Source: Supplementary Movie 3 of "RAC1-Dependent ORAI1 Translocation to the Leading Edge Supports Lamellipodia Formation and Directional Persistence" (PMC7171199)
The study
The authors use U2OS human osteosarcoma cells, including cells with the ORAI1 gene knocked out by CRISPR/Cas9, to test what this plasma membrane calcium channel does in migrating cells.

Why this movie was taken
It belongs to a 2D random motility assay comparing wild-type and ORAI1-knockout cells. The supplement describes only Movies S1 (wild type) and S2 (knockout) for this assay. From the file order, this is most likely S2, the ORAI1-knockout cells, but the numbering does not match, so the genotype is not certain. Single panel, transmitted light (bright field, 10× objective), no fluorescent marker. Cells were plated sparsely on collagen-coated dishes in medium with 10% serum at 37 °C, and filming began at least 90 min after plating. Stated rate: 1 frame every 2 min. The supplement states 132 frames but this file has 101; no clock is printed. Scale bar 100 µm.

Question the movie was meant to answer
How do these cells move and what shapes do they take as they migrate freely, in terms of speed, distance travelled and straightness of path?

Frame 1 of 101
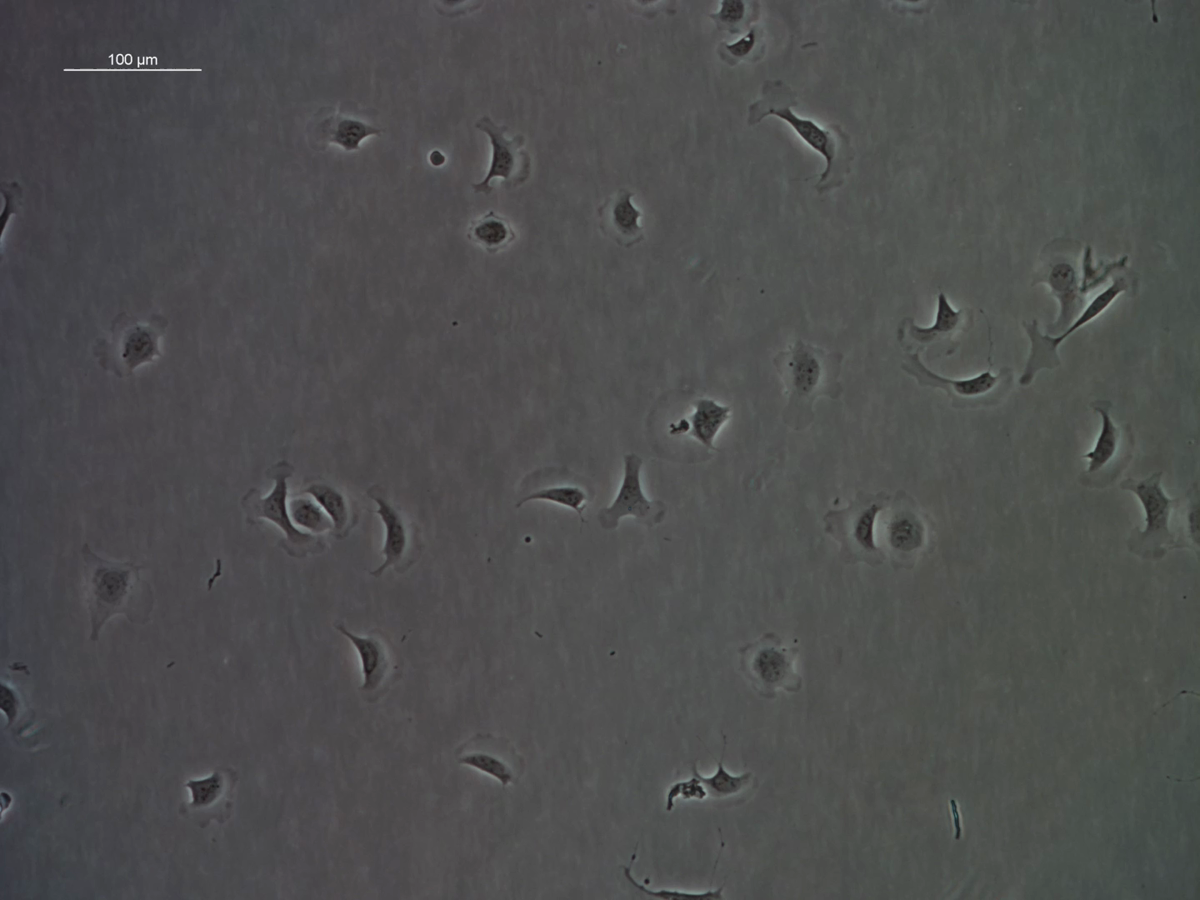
These U2OS osteosarcoma cells have attached to collagen and spread, and many are already polarised, so each can migrate largely on its own. From other work, such a cell crawls by polymerising branched actin beneath its front membrane, gripping collagen through integrin adhesions, and using myosin II contraction to haul the body forward and release the rear. Calcium helps tune contraction and adhesion turnover. ORAI1 is the plasma membrane channel that STIM1 opens when the endoplasmic reticulum's stores run low. The assay asks how fast, far and straight cells travel with or without it; these are probably knockouts, but that is not certain.

Several cells form crescents, with a broad lamella, faint because it is thin, fanning out opposite a thick, concave edge beside the nucleus. That suggests front protrusion and rear contraction are already separated, and predicts movement toward the fan. Others are spread all around a central nucleus with no obvious front, while elongated or three-armed cells have protrusions that probably compete. A few touch neighbours, which could deflect their paths. Both polarised and unpolarised forms therefore coexist, so whatever the genotype, these cells can spread and build lamellae. A single frame cannot show speed or persistence.

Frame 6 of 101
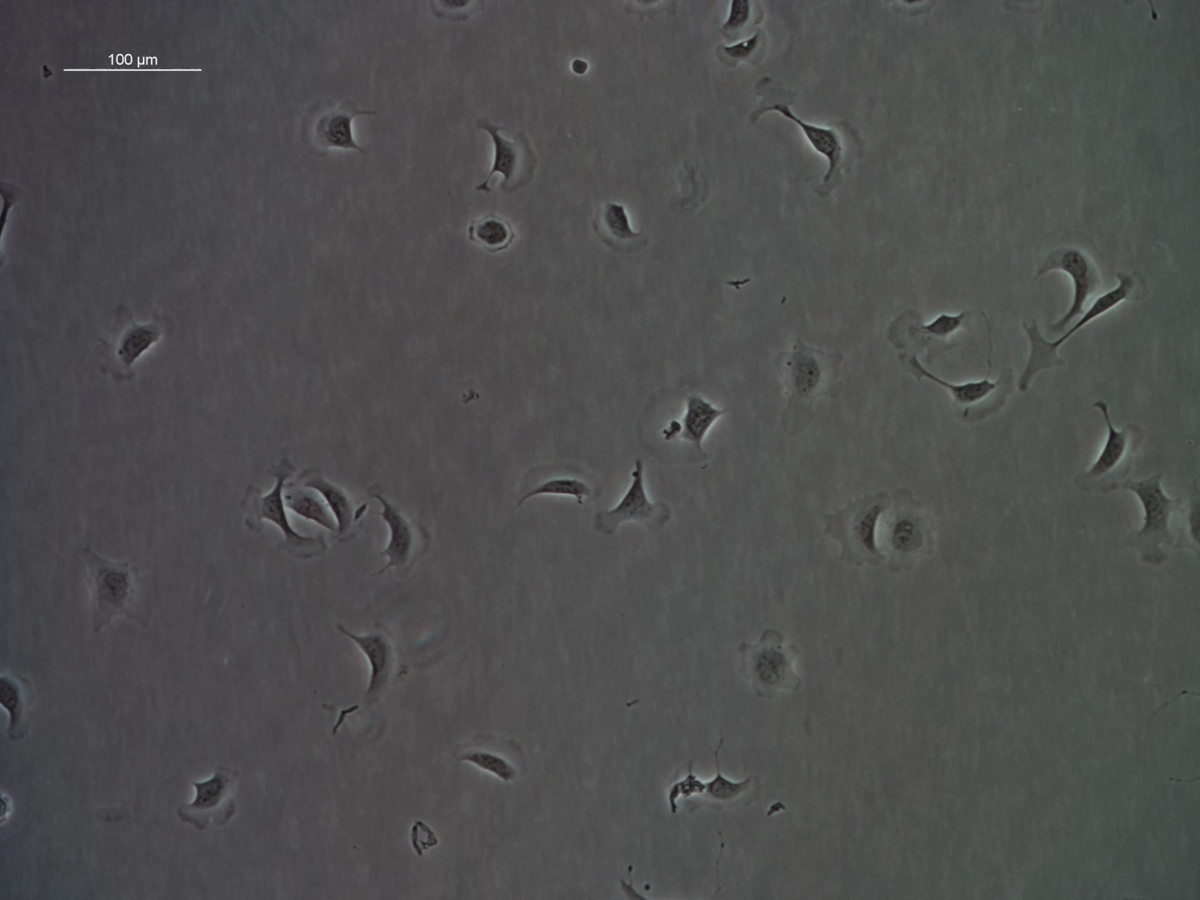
Over these ten minutes, the cells mainly establish or sharpen their polarity, with most bodies moving about 5 µm or less. The upper-left cell changes shape most: its trailing side draws into a smooth concave edge strung between two attached points by about frame 4, while its lamella broadens on the opposite side and the body shifts that way. Rear myosin II tension between persisting adhesions would probably produce this arc. Several existing crescents also edge toward their fans, supporting the earlier prediction. The broad cell beside the tethered one at upper right travels furthest, about 8 µm behind a wide lamella, as its rear tapers into a tail.

Release lags behind protrusion in others. The three-armed cell's single arm narrows to a strand, but its body hardly moves. The long cell at upper right concentrates its body at one end while the other stays anchored, stretching a thin neck between them. The small cell to the right of the upper-centre crescent swings its lamella round, a change of front rather than a steady path. Cells spread all around their nuclei mostly stay put, consistent with balanced protrusion. Without a wild-type comparison, none of this can be assigned to ORAI1.

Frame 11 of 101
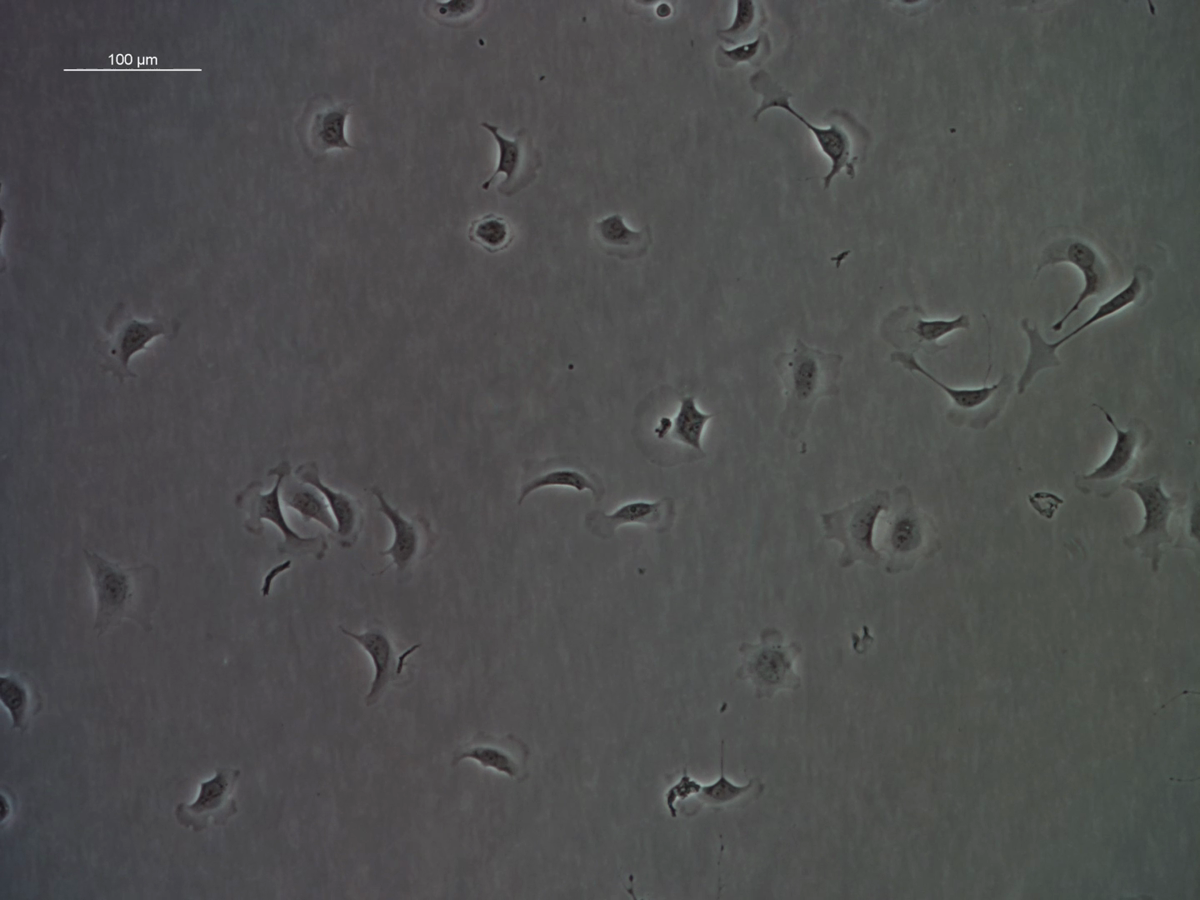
The three-armed cell now completes the rear release that had lagged behind protrusion: its long arm shortens from frame 7 and is gone by frame 9, about 30 µm in roughly six minutes. The cell is left lying crosswise with lamella at both ends, so losing its tail has not yet given it a single front. Such a quick collapse suggests that adhesions at the tip failed under stored myosin II tension, although active disassembly could also contribute. The upper-left cell similarly draws in its trailing strands.

The long upper-right cell remains tethered, its neck thinning as the body pulls away from a still-spread rear. Meanwhile, the far-left cell draws out a tail opposite its lamella, and the spread cell near the centre-right extends a thin lamella downward, so initially balanced cells are beginning to break symmetry. If these are knockouts, rear release does not strictly require ORAI1; its rate cannot be judged without wild type.

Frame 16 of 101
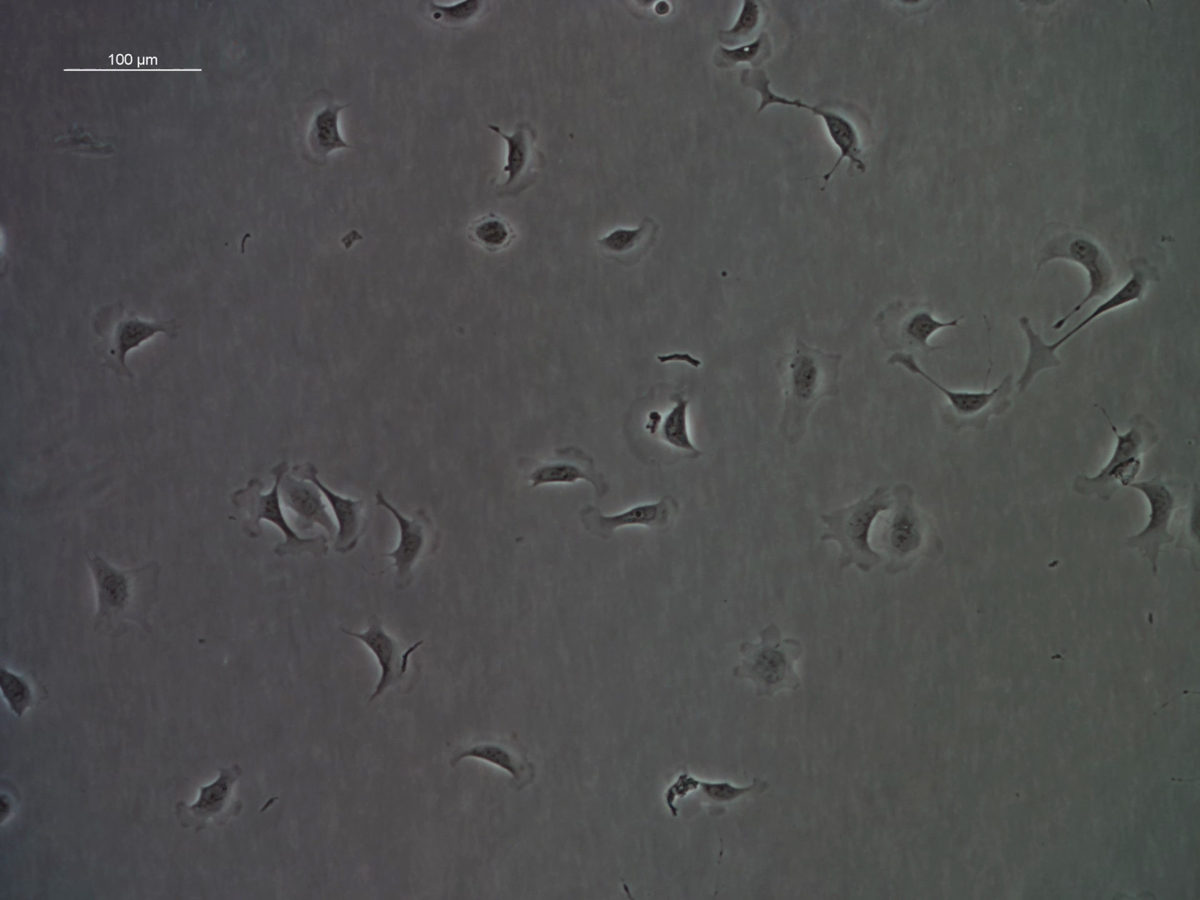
Several cells are now clearing rear attachments and converting that release into forward steps. The central cell resolves a many-pointed body into a single front: its rear spike is lost by frame 12, the trailing edge becomes smooth between two remaining anchors, and the body shifts about 10 µm into its lamella. Shortened rear actomyosin cables probably round off that edge once a local adhesion fails. The round-bodied cell at centre-right also advances about 9 µm, its trailing tail narrowing to a strand while its lamella persists opposite, so a tail that still holds does not have to stop the body. The crescent below and left of the central cell advances convex side first, and the crescent at upper centre draws in its lower tip over the later frames.

Other cells show how attachments or competing fronts limit travel. The long cell near the top keeps its neck, though its rear patch shrinks, and the process at its other end thins to a stalk. The formerly three-armed cell still has lamellae at both ends and makes little progress, supporting the idea of competing fronts. Fully spread cells hardly move.

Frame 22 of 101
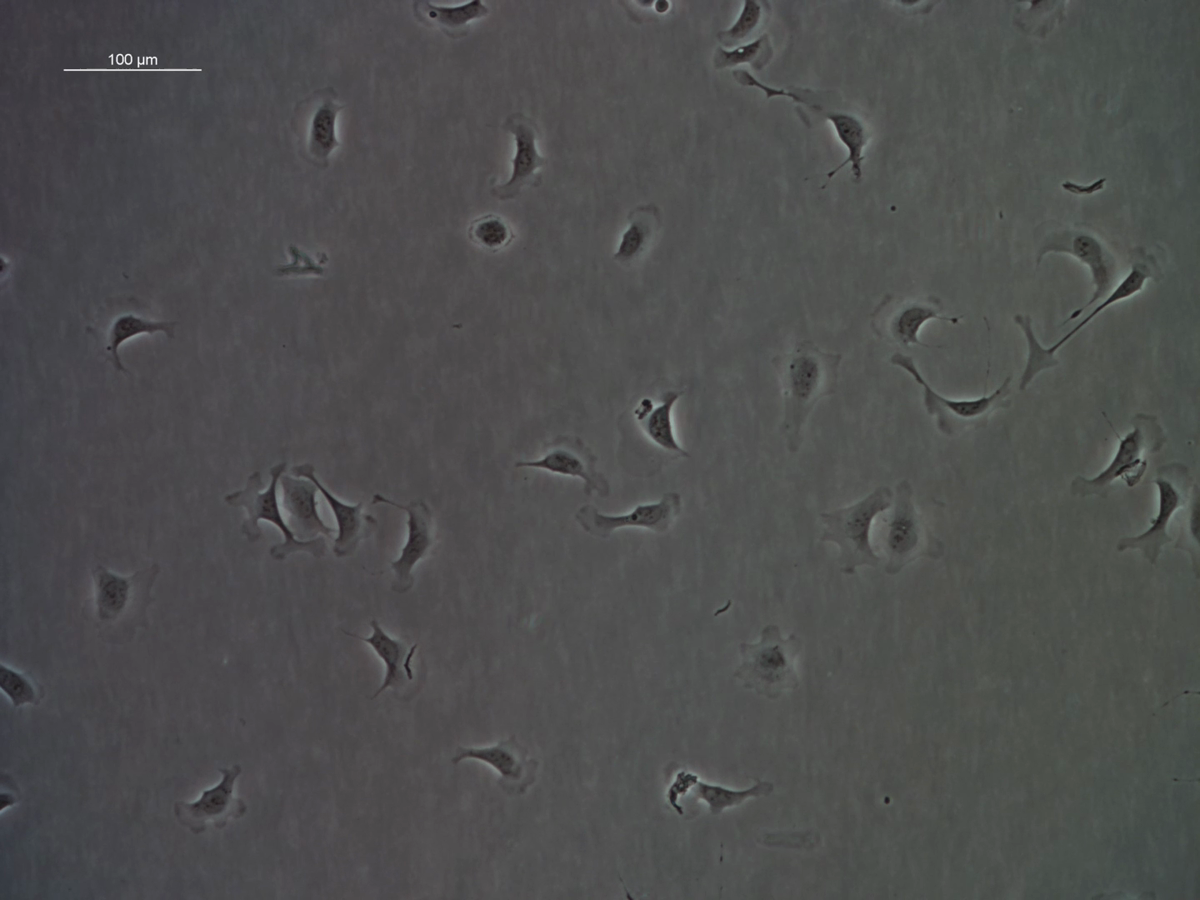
Several cells are turning by reshaping the rear, so front and back are being reassigned as well as pulled forward. The round-bodied cell at centre-right converts its tapered tail into a concave edge while its body shifts about 10 µm into the opposite lamella; the tail tip stays put, which suggests contractile tension strung between lasting adhesions. The far-left cell, which had faced away from its single tail, now has a concave rear between two anchors and advances nearly at right angles to that axis. The small cell at upper centre also swings its long axis steeper behind its lamella.

The long cell near the top begins a larger change: from about frame 18 lamella spreads along its neck, on what had been its trailing side, although the neck's far end stays attached.

The central cell is steadier: it keeps one front and moves roughly 10 µm in 12 minutes. The upper-centre crescent finishes losing its rear tip but now carries lamella at both ends, so release again does not guarantee a single front. The upper-right cell keeps its neck, and the spread cells barely move, so motility remains uneven within this one genotype.

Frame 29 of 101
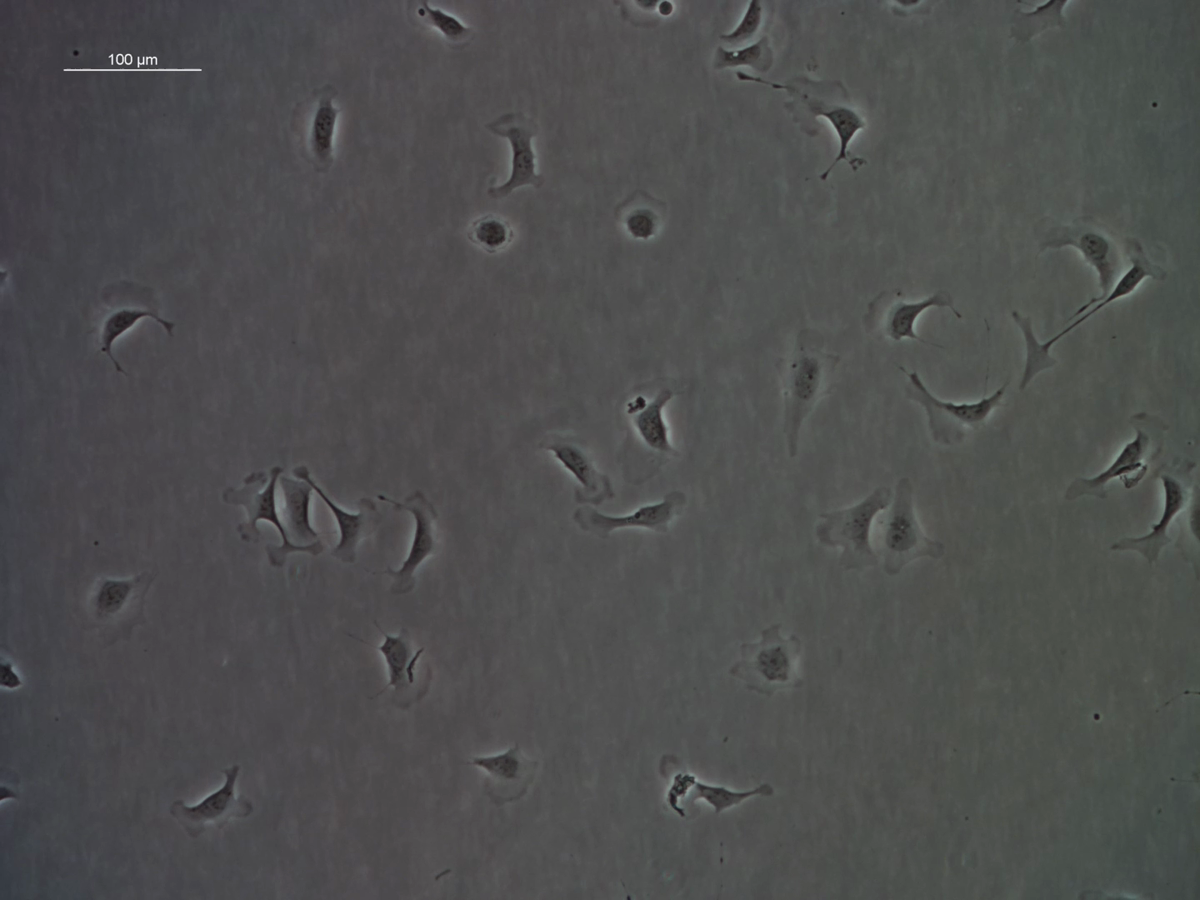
Rear retraction dominates this interval, and losing a tail does different things in different cells. The small upper-centre cell draws its tapered rear into the body, mostly after frame 25, and ends compact and nearly round with a thin lamella. Its body centre shifts about 12 µm toward that lamella, so this is probably tail contraction feeding an advance; early mitotic rounding remains possible. The cell just left of the central crescent also draws in its tail, while its lamella and long axis turn toward the crosswise cell below.

The spiky cell at lower left pulls its points inward, leaving fine strands that are probably still-attached retraction fibres, and a lamella becomes clear opposite.

The long cell near the top is reversing. Its body shifts roughly 7 µm back toward the old neck, where lamella continues to spread, while its opposite end narrows to a forked stalk. Its anchored patch was therefore not a lasting rear. The far-left cell keeps its front, while the upper-right tether holds and most fully spread cells stay put.

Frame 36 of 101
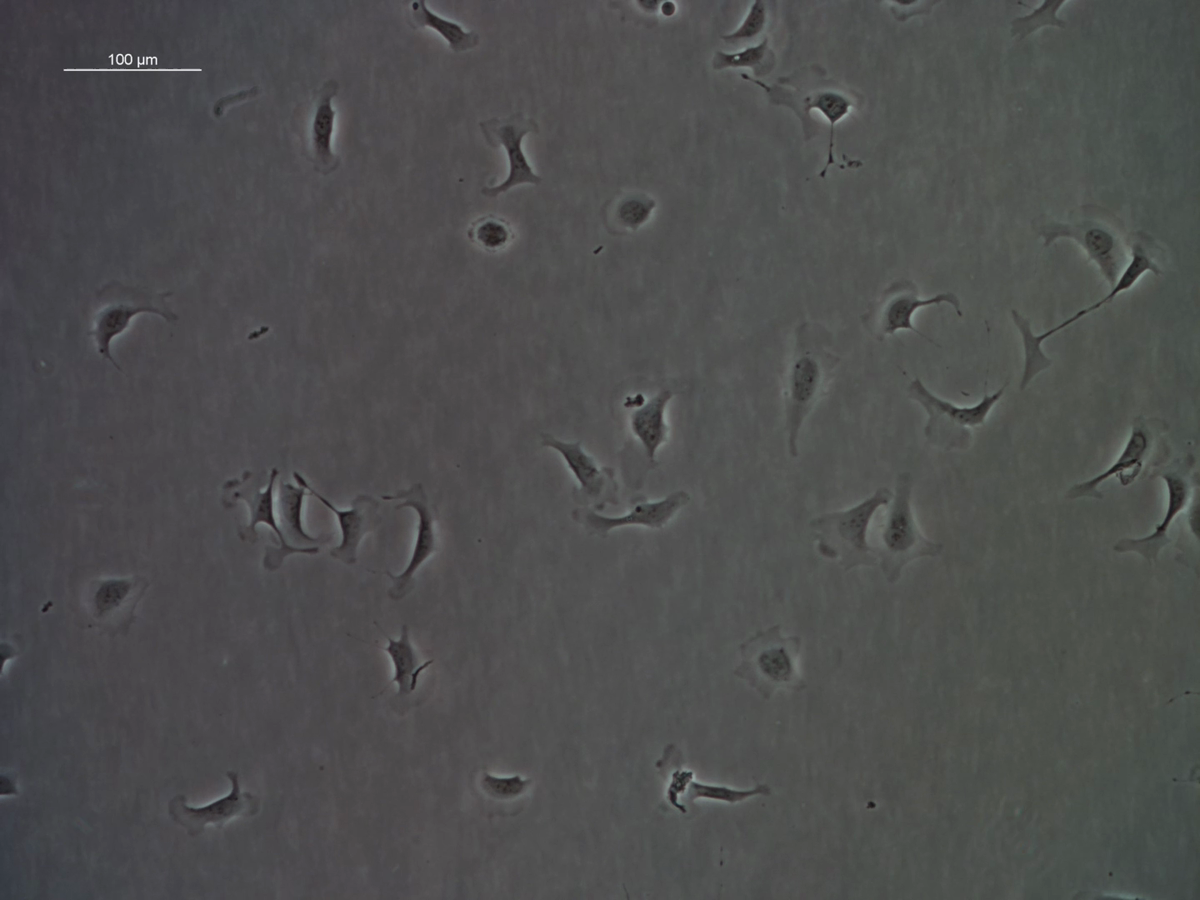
Retraction now turns into forward movement in some cells. The bottom-centre cell gives the clearest case: its tapered tail collapses within about the first eight minutes, leaving a compact body with a smooth rear, and the body moves roughly 15 µm into its lamella, about 1 µm per minute. Tip adhesions probably failed under myosin II tension.

The long cell near the top keeps reversing, its body advancing about 14 µm as the old end thins to a strand with its tip still stuck down, so the anchor stretches instead of releasing. The compact upper-centre cell flattens into an oval and moves about 12 µm, so its rounding was transient contraction and not mitotic entry.

The upper-centre crescent is now waisted, with lamella at both ends and little net travel, as expected for opposing fronts. The upper-right tether still holds, while the neighbour's tail beside it draws back. Fully spread cells barely move, so speed still depends on each cell's polarity.

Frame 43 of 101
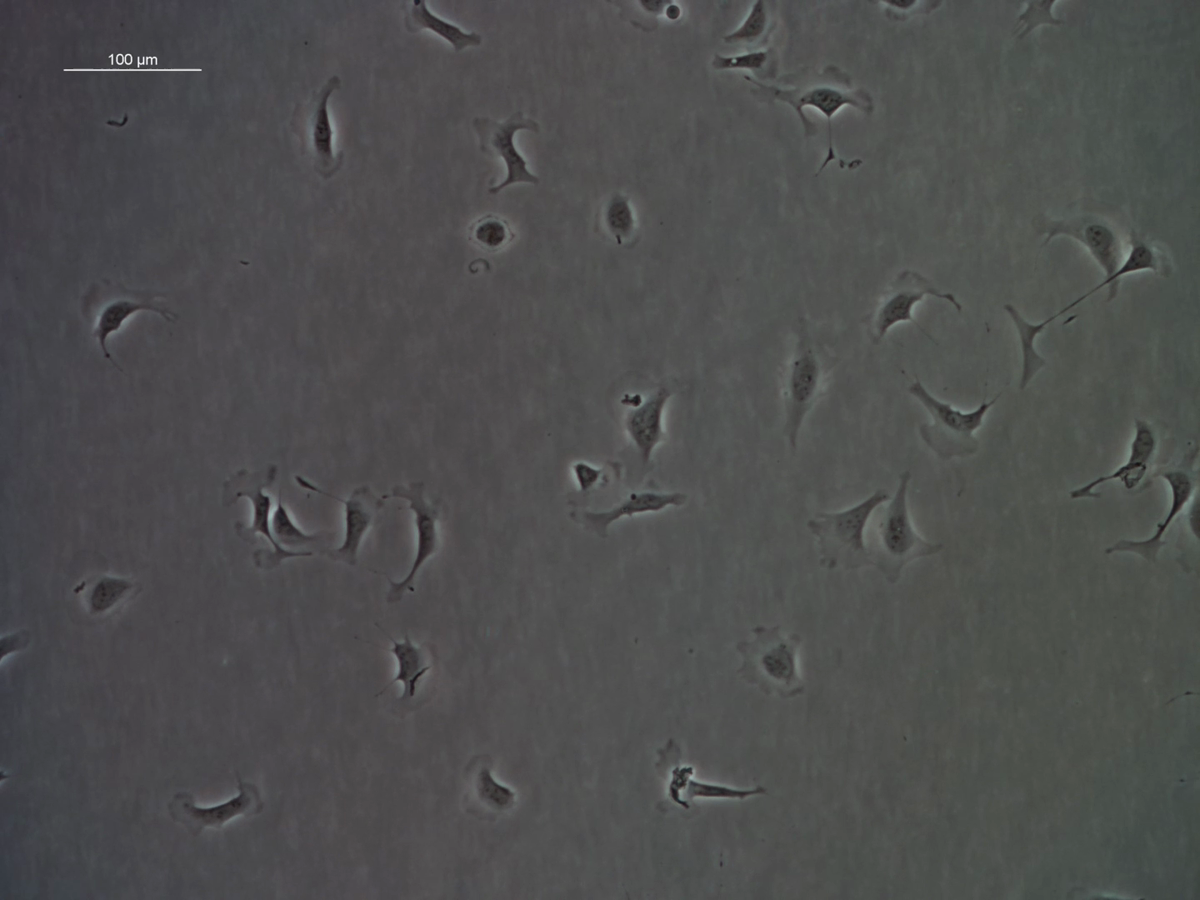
Rear release and turning dominate this interval, and a tail can thin slowly and then fail abruptly. The cell left of the central crescent keeps its tail tip anchored while the tail narrows to frame 41; by frame 43 it has drawn in about 30 µm, most of it in the last two to four minutes. The sudden end suggests adhesions yielding to myosin II tension. Its body barely advances and stays compact beside a thin lamella, so release alone gives little travel.

In the left cluster, the cell enclosed between two crescents narrows its upper end to a thread and pulls its body about 13 µm away from it, beginning to free itself; a neighbour's tail is also stretched to a thread with its tip attached. The upper-right cell moves about 12 µm away from its anchored foot's line while the tether still holds.

The bottom-centre cell swings its lamella from below toward its upper left, and the concave rear rotates with it, so losing its tail did not fix a direction. The reversing cell near the top spreads lamella to both sides while its strand holds, gaining about 8 µm. The small oval upper-centre cell shifts roughly 10 µm, further supporting recovery from contraction.

